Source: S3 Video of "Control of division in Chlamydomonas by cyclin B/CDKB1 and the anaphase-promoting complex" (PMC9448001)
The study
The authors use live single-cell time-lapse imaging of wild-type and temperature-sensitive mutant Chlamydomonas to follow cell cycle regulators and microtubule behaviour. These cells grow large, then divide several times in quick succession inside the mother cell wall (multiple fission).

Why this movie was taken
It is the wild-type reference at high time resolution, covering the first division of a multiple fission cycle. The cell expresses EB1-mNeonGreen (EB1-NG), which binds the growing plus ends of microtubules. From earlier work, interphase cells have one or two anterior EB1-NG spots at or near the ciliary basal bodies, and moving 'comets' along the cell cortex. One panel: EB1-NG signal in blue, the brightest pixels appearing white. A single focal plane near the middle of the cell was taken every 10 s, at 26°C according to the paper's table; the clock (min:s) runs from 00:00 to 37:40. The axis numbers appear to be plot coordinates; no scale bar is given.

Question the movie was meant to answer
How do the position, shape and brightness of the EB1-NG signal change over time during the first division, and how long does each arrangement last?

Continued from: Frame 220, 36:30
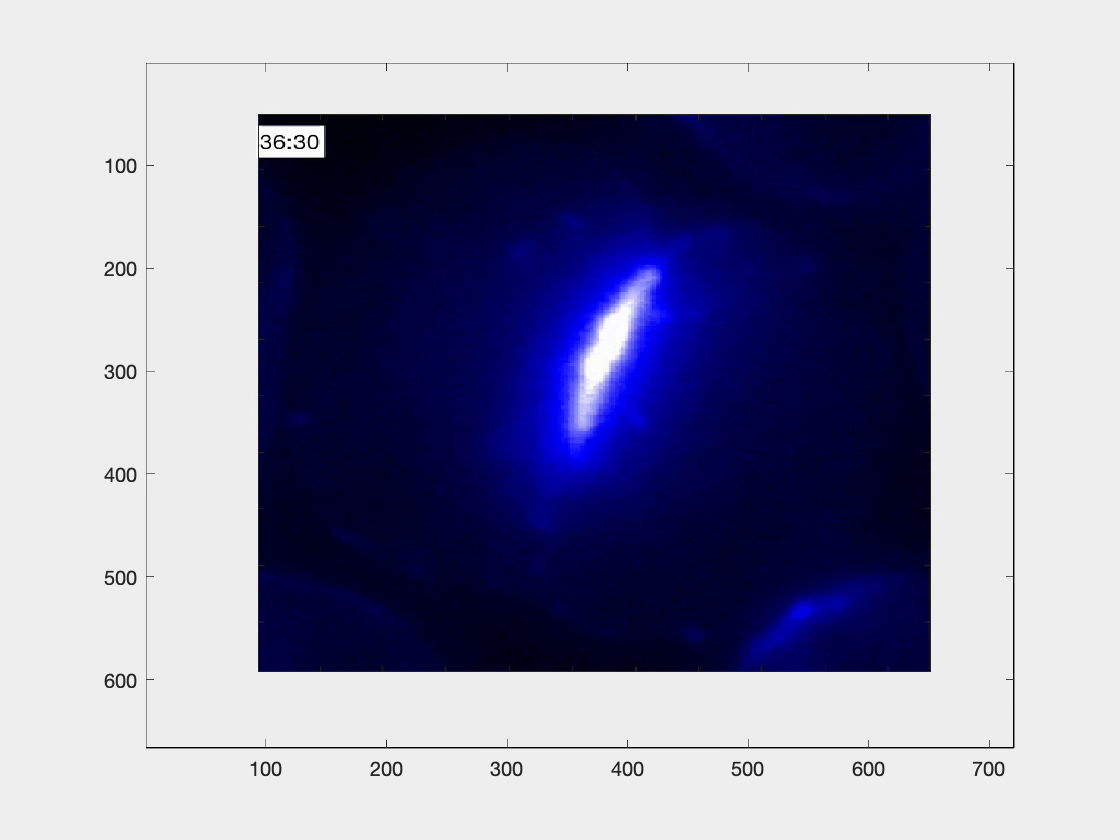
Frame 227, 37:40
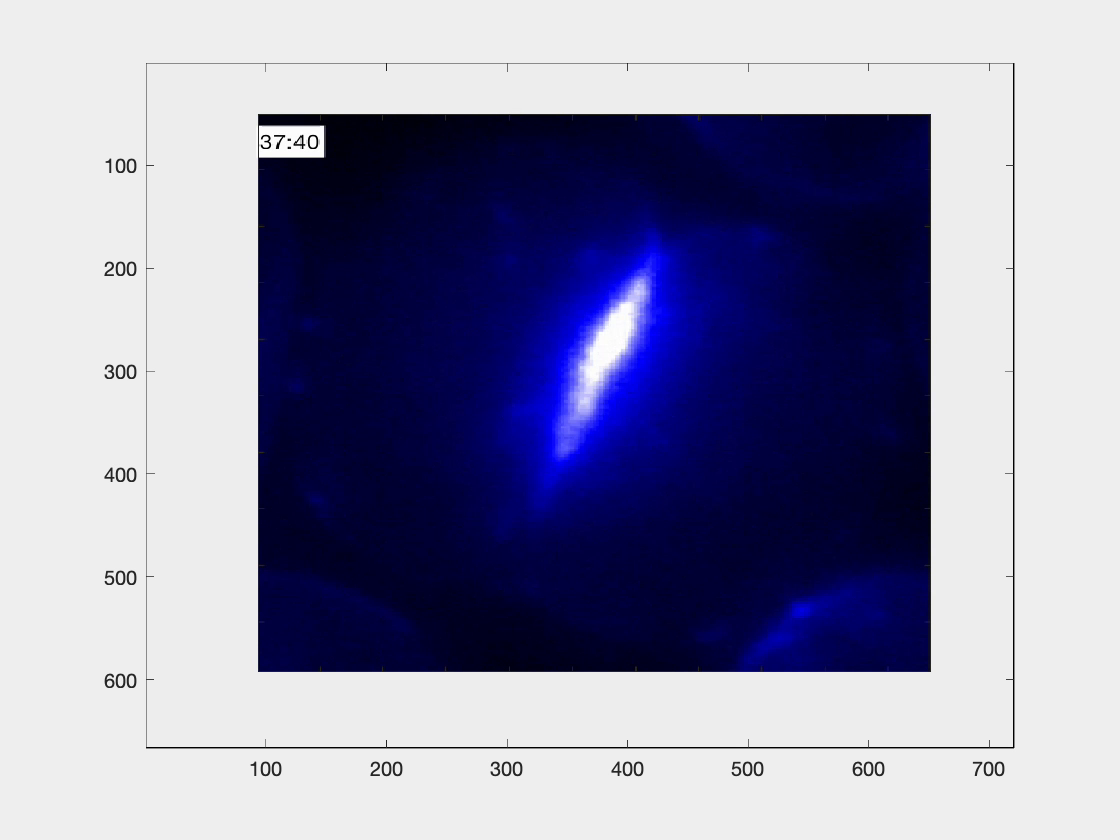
The cell is still maintaining its cleavage array when the movie ends, with no sign of rapid shutdown. The EB1-NG band stops shortening and its length is nearly constant from 36:30, with a faint tapered tip reaching along the uncut plane by 37:40. The intense core lengthens and shrinks between frames, but neighbouring cells brighten and dim as well, so this need not reflect bursts of growth. The posterior half stays dimmer than the core at the end, probably because fewer plus ends grow there.

A thin streak extends from the anterior tip, and a few cortical spots dot one lobe's flank, so growth continues outside the band.

In this cell, the two separated foci lasted about two minutes and the bipolar spindle about three and a half. The cleavage array has lasted at least 22 minutes since 15:10, making cleavage much the longest phase seen here. Its disassembly and daughter separation lie beyond this recording.

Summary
The *Chlamydomonas* cell repeatedly relocates microtubule growth, reported by EB1-NG at plus ends, from its anterior organising centre to a spindle and then to a cleavage array. Until about 06:30 one anterior focus dominates, with brief spots at the cortex and deeper. The focus becomes a two-lobed bar by 06:30 and splits into two by 08:30, probably as duplicated basal body pairs separate. Both centres strengthen while posterior cortical EB1-NG fades by 09:40. Between 10:20 and 10:40 their microtubules bridge, forming a compact spindle of nearly constant length. It probably enters anaphase by 14:10 and narrows to a plate across its axis by 14:30. The plate extends posteriorly into a band from about 15:10, and cortical growth returns between 14:30 and 16:30. A notch flanked by curved arms suggests an anterior furrow by 18:40, and the posterior margin is indented on the same plane by about 23:00. The band, probably a phycoplast seen edge-on, sharpens by 23:30 and persists, fluctuating, to 37:40. Chromosomes, basal bodies and membrane are unlabelled, so mitotic stages and furrowing are inferred.

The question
The movie answers this clearly for position and shape, partly for duration and brightness. A single anterior focus (00:00) lasts at least six minutes, then becomes a bar (06:30 to about 08:10). Two separate foci (08:30) last about two minutes, the bipolar spindle (10:40 to 14:10) about three and a half, and the transitional plate (14:30) under a minute. The cleavage band (23:30, 37:40) lasts at least 22 minutes from 15:10. The first and last durations are minima because the recording cuts them off. EB1-NG brightens at the poles before spindle assembly and is intense in spindle and band. The sharp dip at 14:30 is shared by neighbouring cells, as is much of the frame-to-frame flicker throughout; with display saturation and one focal plane, this prevents quantification.

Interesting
1. Posterior cortical EB1-NG disappears by 09:40, nearly a minute before the poles bridge. The cell may suppress peripheral growth before opening a route for spindle assembly, or the asters may deplete a limited EB1-NG pool, since diffuse posterior signal falls too. I am confident of the order in this cell, not of the cause. Volumetric EB1 and tubulin imaging with a CDK reporter would test it.

2. The poles bridge within about 20 s while the distance between them hardly changes. A switch such as opening of the polar nuclear envelope could permit this. The speed is clear, the cause a guess. Imaging EB1-NG with envelope and nuclear-leakage markers would test it.

3. The cleavage array arises where the spindle plate narrows, then lies between an anterior notch and a shallow posterior indentation. The midzone may seed the array, and cleavage may close on it from both ends, as transmitted light shows in the companion wild-type recording. I am confident of the shared location and fairly sure of the posterior indentation, but not of inheritance or furrow rate. Photoconverted tubulin would test inheritance; a membrane marker with timed microtubule depolymerisation would test furrow dependence.

